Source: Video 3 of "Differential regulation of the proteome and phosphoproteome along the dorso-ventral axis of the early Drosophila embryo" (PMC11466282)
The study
The authors compare the proteomes and phosphoproteomes of mutant embryos representing dorsal, lateral and ventral cell populations at gastrulation, then test the role of microtubules by injecting living embryos with Colcemid, a drug that depolymerises them.

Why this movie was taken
It covers the dorsal side of the embryo; companion movies cover the ventral and lateral sides. Two living embryos are shown in mid-sagittal view, as a Z re-slice through the epithelium: water-injected control on top, Colcemid-injected below (the caption says left and right, but the frames are stacked and labelled). Green is cell membrane (EGFP-CaaX); magenta is nuclei (H2Av-mRFP1). The printed clock is in minutes and runs from -29' to 10'; 0 is the onset of gastrulation as defined by the authors, so the movie starts during cellularization. Scale bar 10 µm. The caption does not state the anterior-posterior orientation.

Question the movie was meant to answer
Do cell shape, nuclear position and folding of the dorsal epithelium depend on microtubules, and if so, how?

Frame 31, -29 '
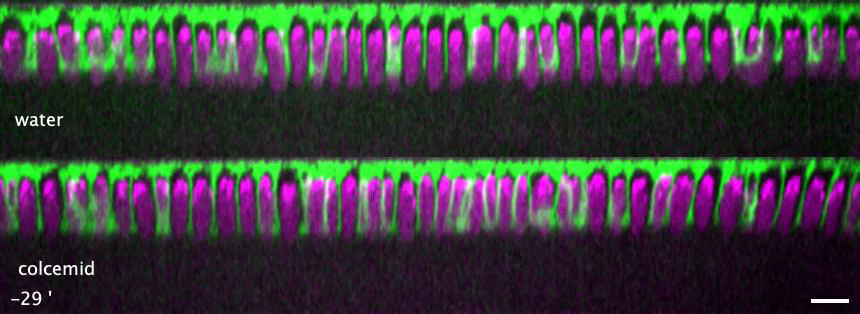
The dorsal blastoderm is turning a syncytium into an epithelium: membrane grows inward between neighbouring nuclei, giving each its own columnar cell with an apex at the embryo surface and a base toward the yolk. In other studies, microtubules growing from apical centrosomes form an inverted basket around each nucleus, helping to elongate and position it and supporting membrane delivery to the furrows. Actomyosin at the furrow tips later closes the cell bases. At gastrulation, dorsal cells normally shorten and, in places, form transverse folds. Colcemid tests whether these changes need microtubules.

Both embryos are well into cellularization. EGFP-CaaX marks dense apical membrane, probably still including folds and microvilli, and furrows running down between nuclei. H2Av shows one row of elongated nuclei just under the surface, brightest apically, probably where heterochromatin clusters, though signal loss with depth may contribute. In the control, many nuclei extend beyond the furrow tips, so the lateral membranes still have to grow. In the Colcemid embryo, furrows reach nearly to the nuclear bases, and some cells lean. That may reflect slight differences in stage or slice angle, so it is not yet a drug effect. Nuclei are elongated and aligned in both, and neither epithelium is folded.

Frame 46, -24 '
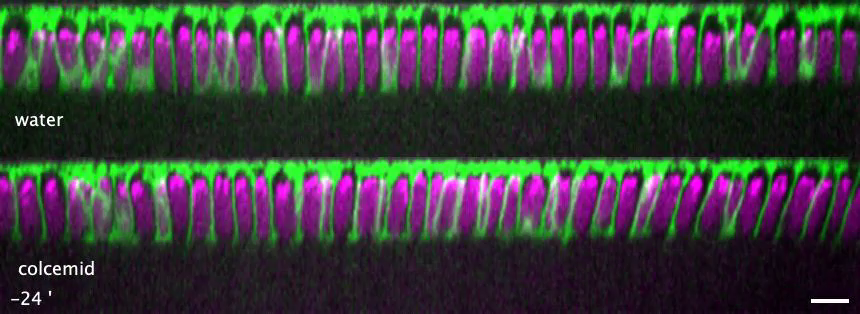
Furrow growth has carried the control's lateral membranes past the nuclei. EGFP-CaaX tips that lay above many nuclear bases now reach or slightly exceed them, an advance of roughly 4-5 µm in 5 minutes while the nuclei stay at about the same depth. The cells are therefore lengthening mainly by adding membrane, fed in other studies by vesicle delivery and unfolding of apical microvilli. The control's apical membrane looks somewhat patchier, which fits use of that reserve but does not prove it.

The Colcemid cells also lengthen, by perhaps 2-3 µm, so furrow growth is not blocked. Because they started further along, their smaller gain cannot yet be called slower delivery; residual microtubules or recent drug action could also explain continued growth.

Their lean has become stronger and is shared by neighbouring cells toward one end, while control cells stay mostly upright. Shared tilt suggests tissue shear rather than individual nuclei losing support, though its cause is unclear. Nuclei remain elongated in both embryos.

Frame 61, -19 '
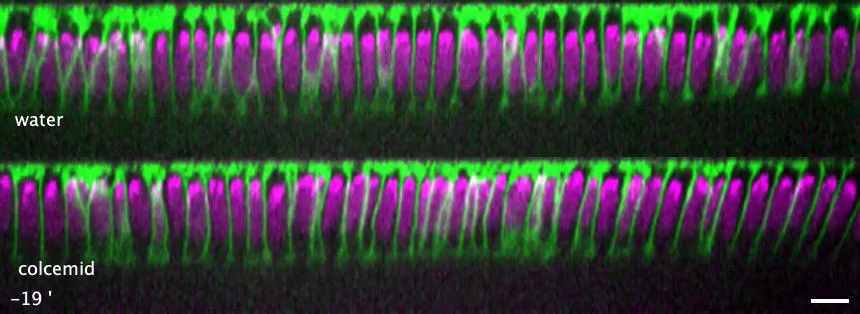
Both epithelia are now lengthening at a similar rate, so the Colcemid cells' smaller gain earlier was probably not a lasting defect in membrane delivery. EGFP-CaaX furrow tips advance about 4-5 µm in each embryo and now extend clearly past the nuclear bases, enclosing new cytoplasm on the yolk side. Many tips are swollen, as expected of furrow canals, where actomyosin gathers in other studies. The dense apical membrane becomes thinner or more broken in both, which supports use of the apical reserve, perhaps also with vesicle delivery. If microtubules are largely gone, growth at this stage tolerates their loss, but the movie does not show how completely they are removed.

Nuclear position hardly changes. Control nuclei lie about 6 µm below the surface, at most 1 µm deeper than five minutes ago, and Colcemid nuclei stay near 4 µm. Most of that offset was already present at the start, so it reflects a difference between the two embryos as readily as lost microtubule-based positioning. The Colcemid cells' regional lean persists, and nuclei in both remain elongated.

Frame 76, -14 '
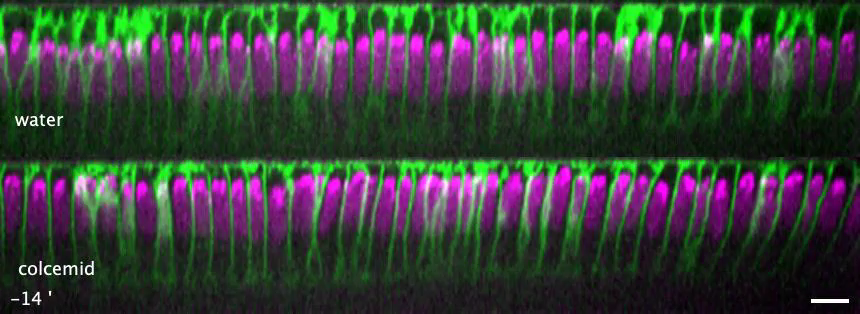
Both epithelia keep building lateral membrane at a similar pace, with EGFP-CaaX furrow tips advancing about another 5 µm in 5 minutes. Because most nuclei barely lengthen or move, most of the new height is nucleus-free cytoplasm on the yolk side. Sustained growth in Colcemid argues further against a strong block in membrane supply, although how much microtubule remains is still unknown. The apical membrane meanwhile opens into separate cell outlines in the control and becomes a thinner, broken layer in Colcemid, as expected if folded reserve is passing into the sides. The swollen furrow canals become fainter, but signal loss with depth prevents reading this as cell bases closing.

The control's nuclei are starting to differ by position. About eight neighbours near the end away from the leaning Colcemid cells sink by about 2 µm, to roughly 9 µm deep, and their apices sit slightly lower too, while most other control nuclei stay at 6-7 µm. A shared move by a block of neighbours suggests a local programme rather than random drift. Colcemid nuclei stay level at about 4 µm, which keeps alive the idea that microtubules help set nuclear depth, without excluding embryo-to-embryo variation. The Colcemid cells' regional lean persists without clearly worsening, and neither epithelium folds.

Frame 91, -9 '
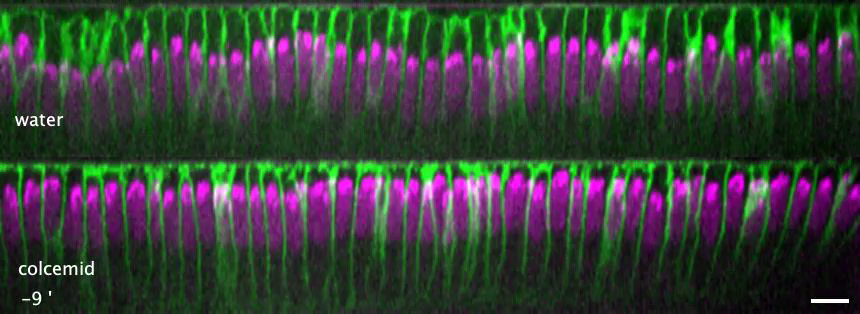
Control cells are now moving their nuclei toward the yolk, in local groups rather than as an even sheet. The group that led sinks another 6-7 µm, to roughly 16 µm below the surface; a second group, in the middle, follows from about 7 to 12 µm, and neighbours stay near 8 µm, so the row becomes wavy. Nuclear bases descend too, so whole nuclei are moving, not just shortening. Colcemid nuclei stay in a nearly level row, 4-6 µm deep, which strengthens the case that microtubules help move nuclei basally, although this is still one embryo each.

The sinking groups could be preparing to fold: in other studies, dorsal fold cells shift their junctions basally and shorten with the help of apical microtubules. Their apices already round up and lie 2-4 µm below those of their neighbours, so the surface begins to give where nuclei sink, although no cleft has formed.

The Colcemid sheet meanwhile shortens lengthwise. Cells at its upright end shift up to 9 µm toward the middle and those at the leaning end about 3 µm, while control cells move up to 6 µm and from one end only. Dorsal cells of untreated embryos also draw together lengthwise before gastrulation [PMC4636290]; why this is stronger here is unclear. Colcemid lateral membranes still extend basally; the control's tips are too faint to compare.

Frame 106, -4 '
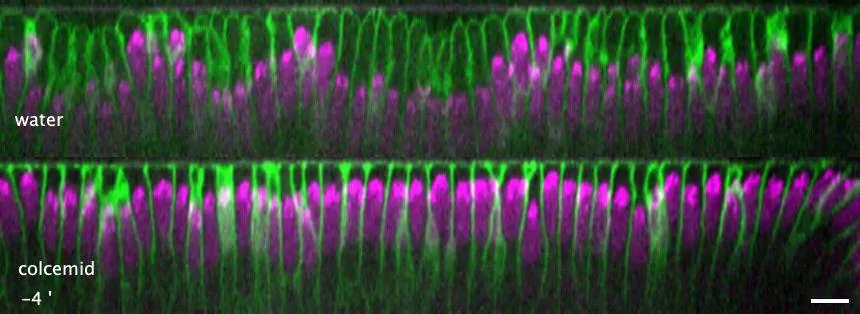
Control nuclei now sink faster and in a clearer pattern. The middle group, which started later, drops from roughly 12 to 22 µm below the surface, while the group that led also reaches at least 22 µm. Between them a few crest nuclei hold their depth or rise by 1-2 µm. A uniform basal drift would not give this divergence. It points to position-dependent control of nuclear depth, and crowding may push some crest nuclei apically.

Apices over the deep groups round into domes, and those in the middle now lie about 4-6 µm below their neighbours'. The control sheet shortens little meanwhile, so this first dip probably arises from the cells themselves. No cleft has formed, and because junctions are unmarked a basal junction shift cannot be seen.

The Colcemid sheet is the more compressed one: its ends converge by another 10 and 7 µm, against about 3 µm in the control. Yet most nuclei remain 4-5 µm deep under flat apices. A few sink singly or in pairs, so movement is not abolished, and crowding or residual microtubules could explain them; the coordinated group descent is missing, which strengthens the microtubule case. Cells now lean outward at both ends of the sheet, mildly at one and strongly at the other, which fits curved tissue entering view better than one-way shear.

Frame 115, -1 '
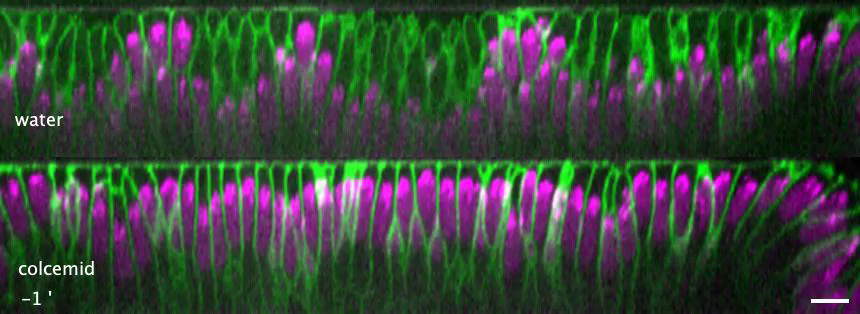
Control nuclei keep separating in depth. The middle group sinks another 2-3 µm, to about 24 µm, while several crest nuclei rise by 1-2 µm and crowd together, leaving a steep step between neighbouring cells. Apices over the deep group remain domed and 4-6 µm below the surface, no lower than before, so the depression holds while nuclei go on sinking.

Both epithelia are now being compressed lengthwise. In Colcemid, cells near the leaning end shift about 8 µm toward the middle, accelerating, and those at the other end about 3 µm inward. In the control, both ends move inward by 3-4 µm, most of it in the last two minutes. Colcemid nuclei become more staggered but stay mostly apical under flat apices, so crowding alone does not reproduce the control's grouped descent. This favours a microtubule requirement.

At the leaning end, Colcemid cells now fan out, with steeply turned nuclei appearing below, and the last control cells at the same end begin to tilt too. The lean is therefore probably mostly tissue geometry, a curved pole or fold margin moving into view, perhaps driven by early gastrulation movements.

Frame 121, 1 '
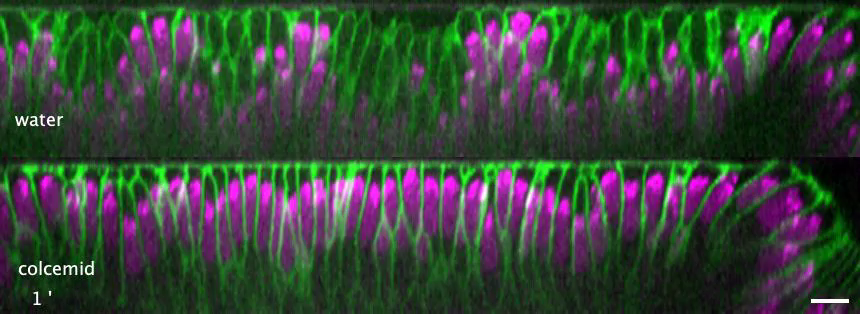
Both epithelia are being pushed lengthwise from the same end, but only the control yields. Its cells there shift about 7 µm toward the middle, while the crest on the far side of the middle deep-nucleus territory stays nearly still. That territory therefore narrows by roughly 4-5 µm. Its apices lie about 5-7 µm below the surface, barely lower than at -1', so the push squeezes a depression that nuclear descent had already marked. Its nuclei are now so deep that H2Av is barely detectable. Local cell changes thus probably choose the site, and compression may help turn it into a fold.

Colcemid cells move as far, about 8 µm near the pushed end, yet their apices stay flat and most nuclei apical. Compression alone is thus not folding this sheet, which fits a microtubule requirement.

Control cells at the pushed end now fan clearly around a curve, as in Colcemid, so the lean there is probably tissue geometry rather than a drug effect. The push may come from posterior gastrulation movements, if this is the posterior end. Cells at the opposite end of the control also drift inward by about 3 µm, so it is squeezed from both sides.

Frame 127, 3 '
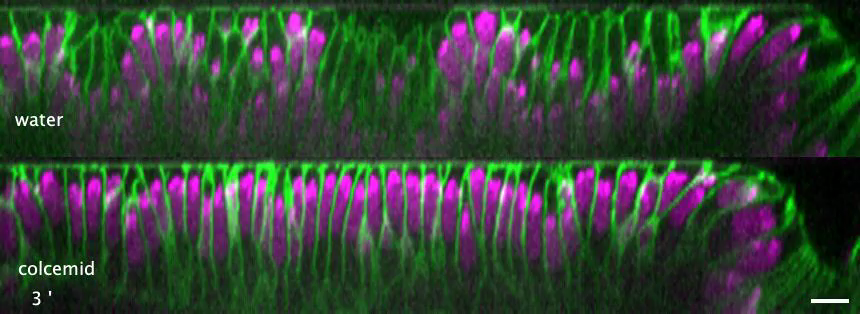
Both embryos are still being shortened along the dorsal midline, and their pushed ends are now probably forming the posterior midgut cup. In Colcemid, the curved surface turns inward and a facing membrane appears across the gap. Its cells there have tightly spaced membranes and nuclei set well below their apices. Apical constriction, which drives this invagination in other studies, could displace nuclei without many microtubules, so Colcemid probably does not simply freeze nuclei or disable contractility.

In the control, the cells near the pushed end move 8-9 µm toward the middle, faster in the second minute, while the opposite crest moves only 1-2 µm. The deep-nucleus territory narrows by 6-7 µm and its membranes crowd together, but the depression stays about 5-7 µm deep. Compression has therefore not yet deepened the fold; the cells mainly narrow.

Colcemid cells shift up to 8 µm, packing nuclei more tightly under flat apices. This strengthens the view that dorsal folding needs local, probably microtubule-dependent cell changes as well as a push.

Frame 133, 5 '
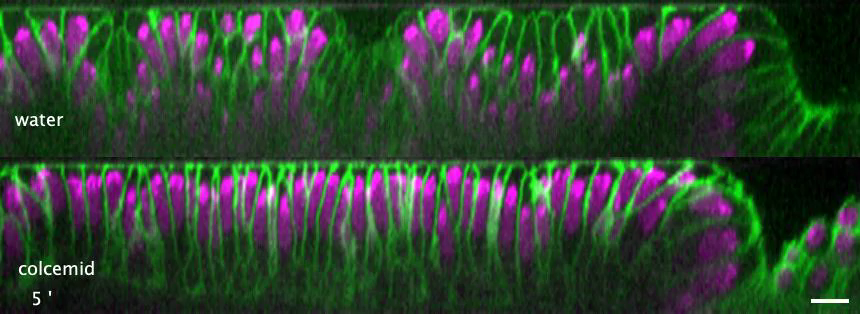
The control's compression is now converting into folding. The crest nearer the pushed end moves about 12-13 µm toward a nearly still opposite crest, narrowing the deep-nucleus territory from about 30 to 20 µm, faster in the second minute. Its apices sink to about 9-10 µm, turning the shallow depression into a narrower furrow, probably a dorsal transverse fold. This updates my previous reading: compression probably deepens a site first marked by nuclear descent, though local shortening may contribute. A second site also narrows: around the group whose nuclei sank first, crest nuclei move from about 21 to 17 µm apart as cells at that end drift inward by about 5 µm, but its apices dip only 4-5 µm.

Colcemid cells still shift 6-8 µm, but the sheet stays flat and its mostly apical nuclei only pack and stagger. The push persists without producing that fold, strengthening a microtubule requirement for local shape change.

Rounded cells with small round nuclei now enter across the Colcemid gap. They are probably pole cells, which would make this the posterior end and explain the earlier facing membrane. The control's posterior surface also plunges inward, its apices converging, so posterior midgut invagination probably proceeds in both embryos.

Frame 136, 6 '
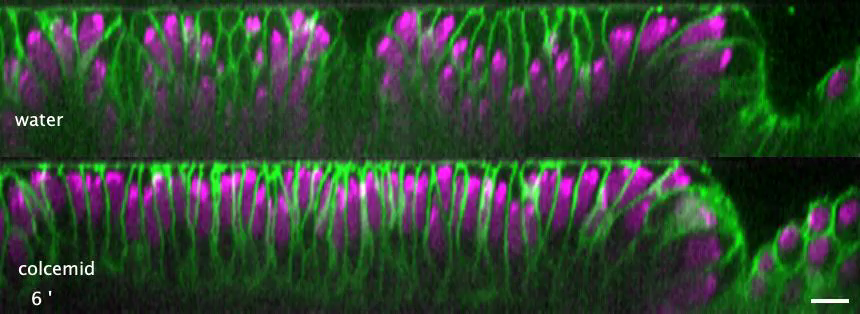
The control's push is now absorbed largely by the posterior of its two narrowing sites. From the crest on the pushed side to the posterior surface, cells slide about 7-8 µm together with little change in spacing, while the opposite crest barely moves. The deep-nucleus territory therefore shrinks from about 20 to 12-14 µm, closing the furrow into a narrow cleft that stays about 10 µm deep. This site yields more readily than the deep-nucleus group just behind it, which is carried along without folding. Basal nuclear descent alone therefore does not decide where the sheet buckles; local cell shortening or a junction shift, neither visible here, may add to it. The anterior site narrows by another 1-2 µm as anterior cells move 3 µm posteriorly.

A rounded cell with its own nucleus now appears across the control's posterior gap, probably a pole cell, supporting the posterior identity. The inward-turned floor moves about 8 µm with the sheet.

In Colcemid, pole cells also advance up to about 7 µm, but the epithelium moves only about 3 µm. Its nuclei stay mostly apical and its surface flat in mid-dorsum, so part of the difference in folding could now reflect weaker or slower compression. At its anterior edge, however, cells begin to arch over tilted, deep nuclei, so bending is not abolished everywhere.

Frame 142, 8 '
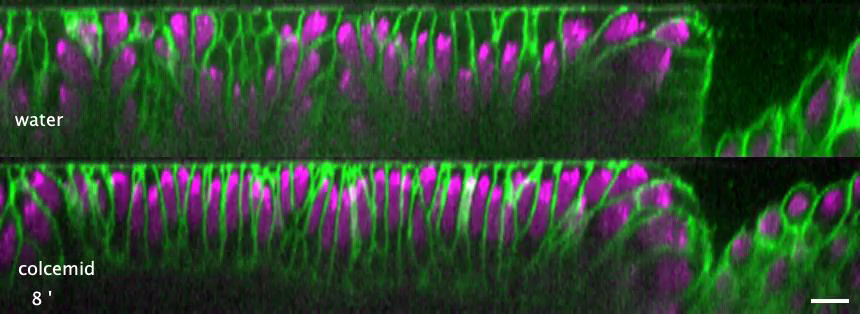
The control's fold closes at the surface, its crests drawing almost together. The posterior crest slides roughly 15-16 µm toward a partner that moves only a few micrometres to meet it, faster in the first minute, and the open cleft between their apices disappears. Any buried cleft is too deep and faint to measure. The neighbouring deep-nucleus group travels with the sheet, narrowing only slightly without buckling. Anterior cells keep drifting posteriorly, by about 7 µm, and at the anterior site the flanking cells meet over the shallow dip. This is probably a second, smaller fold; two dorsal folds at stereotyped positions are known in wild type [PMC4636290].

The control's posterior floor sinks out of view as its wall steepens and more cells, probably including pole cells, enter, consistent with continued midgut invagination.

In Colcemid, pole cells advance about 12-14 µm, yet the mid-dorsal epithelium moves only 4-5 µm and stays flat, its nuclei mostly apical. I earlier suggested weaker compression might contribute to the missing fold; equally, the sheet may move less because it cannot fold. Its anterior edge does fold: membranes converge from the surface between tilted nuclei lying well below the row, perhaps the dorsal end of the cephalic furrow. Deep folding is thus possible somewhere in this embryo.

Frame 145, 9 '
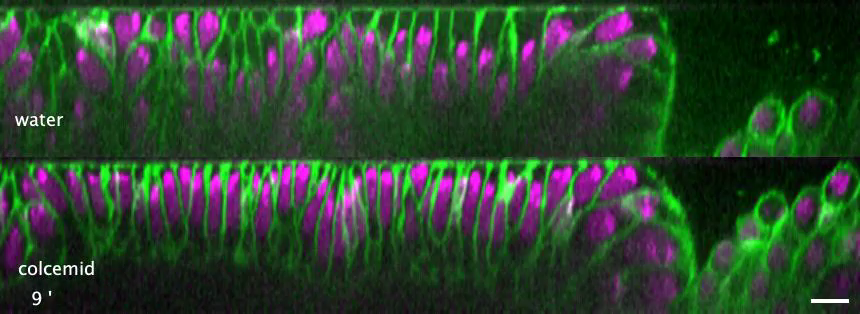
The control keeps feeding tissue toward a fold that has already closed. Mid-sheet cells shift about 5-6 µm toward the anterior crest, which stays nearly still, so the cells between them crowd and the nuclei beside the closed crest now lie deeper or tilted. The posterior crest is probably rolling into the fold, although its buried part cannot be followed. The neighbouring deep-nucleus group again travels without buckling.

The control's posterior wall advances about 9 µm, while cells just in front move about 4 µm, so the shoulder is shortening, probably as cells turn over its edge. Rounded probable pole cells replace the angular cells opposite, consistent with the midgut cup carrying them inward.

In Colcemid, pole cells advance about 7 µm, the facing wall 4-5 µm and mid-dorsal cells only 2-3 µm. Posterior invagination thus continues. Most of the mid-dorsal sheet stays flat, but one small cluster now crowds: several neighbouring nuclei lie deeper than the row and their membranes draw together toward the surface, without an open notch. The fold at the anterior edge persists with deep, tilted nuclei beside it. Weaker drive or a sheet that cannot yield smoothly could still explain the slow mid-dorsal movement.

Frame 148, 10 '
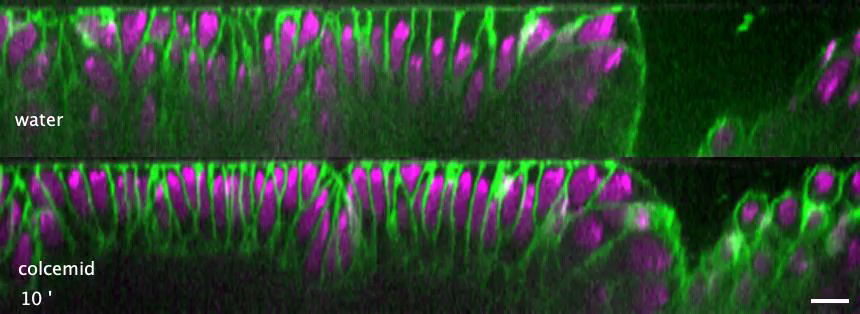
The Colcemid sheet now yields locally. In mid-dorsum, the crowded cluster squeezes further below the row, its nuclei deep and tilted, while membranes fan from a surface notch about 3-4 µm deep and flanking cells lean over them. Cells on its two sides move toward it, by 1-2 µm from the front and about 2.5 µm from behind, so compression is spent here. This resembles passive buckling more than the control's early, broad nuclear descent, although a delayed, weakened fold or residual microtubules could contribute. The fold at the anterior edge also remains. Microtubules thus appear needed for timely, coordinated descent and deep mid-dorsal folding, rather than for every local displacement.

The control's mid-sheet cells slide about 6 µm anteriorly while the most anterior cells drift about 3 µm the other way, so crowding continues around the closed fold. Its posterior wall advances about 8 µm and a probable pole cell travels about 11 µm while sinking. Cells with elongated nuclei follow, probably trailing epithelium, consistent with the pole cells being carried into the midgut cup.

Colcemid pole cells advance about 5 µm and the facing wall 2-3 µm: invagination continues, but more slowly.

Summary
The dorsal epithelium first builds tall cells, then repositions nuclei, then folds as the sheet is compressed. From -29' to -14', EGFP-CaaX furrows grow past the nuclei at similar rates in both embryos while apical membrane thins, consistent with use of folded reserve. Control nuclei sink in groups, the first from about -14' and the middle one after it, from 7-9 µm to 22-24 µm by -1', while crest nuclei between them stay apical or rise. Apices over these groups dome and dip 2-4 µm by -9' and, in the middle, 4-6 µm by -4'. Compression, mainly from the probable posterior end, then narrows the middle territory; a cleft about 10 µm deep forms by 5-6' and closes at the surface by 8'. A second, shallower site toward the anterior also narrows and closes by 8'.

Colcemid nuclei stay mostly 4-5 µm deep under flat apices, although a few sink. This sheet shortens earlier than the control's, by about 14% from -14' to -4' against about 4%, and is pushed again later, but mid-dorsum only packs and staggers until a cluster crowds at 9' and notches at 10'. Its anterior edge folds from about 6'. Posterior surfaces turn inward in both embryos and probable pole cells enter, suggesting that midgut invagination continues despite the drug.

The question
The movie answers partly. Coordinated basal nuclear movement, apical doming and timely mid-dorsal folding appear to depend on microtubules. The control's nuclei and apices descend from -14' to -4', while its sheet hardly shortens; the Colcemid sheet shortens strongly then without grouped descent, so crowding alone does not replace it. Columnar growth and posterior inward turning tolerate Colcemid, and so does a fold at the anterior edge, perhaps the dorsal end of the cephalic furrow, which also forms in the Colcemid embryo of the companion lateral movie. Microtubules are therefore not needed for every fold. How they act is not shown. They may move nuclei directly, or remodel and shorten cells so that nuclei follow and the sheet can fold. Cell bases fade with depth, so shortening cannot be measured. There is one embryo per condition and no microtubule marker, nuclear depth already differed by about 1.5 µm at -29', and mid-dorsal Colcemid cells moved less after about 3'.

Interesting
1. Several control territories lower their nuclei, but only one forms a deep cleft; one closes over a shallow dip and another is carried along. Nuclear descent may prepare cells without choosing the fold site. The observation is fairly secure, the interpretation moderate. Imaging junctions and cell height together, and blocking posterior compression by laser cuts or cauterisation, would separate local shape change from push.

2. Crest nuclei rise as neighbours sink (-4' to -1'). Crowding could push them up, or crest cells could actively hold them apically. Confidence is low to moderate because the displacement is only 1-2 µm. Tracking whole cells in 3D while locally inactivating Colcemid or a photoswitchable microtubule inhibitor would help.

3. The Colcemid sheet shortens early (-14' to -4') without folding, then forms a late notch with deep, tilted nuclei (9-10'). The shortening may be an exaggerated form of the dorsal contraction seen in untreated embryos [PMC4636290]; the notch may be passive buckling, a delayed fold, or local contraction by surviving microtubules or actomyosin. Both events are clear, their causes uncertain. More embryos with live tubulin and myosin markers, plus tension-releasing cuts, could distinguish these.

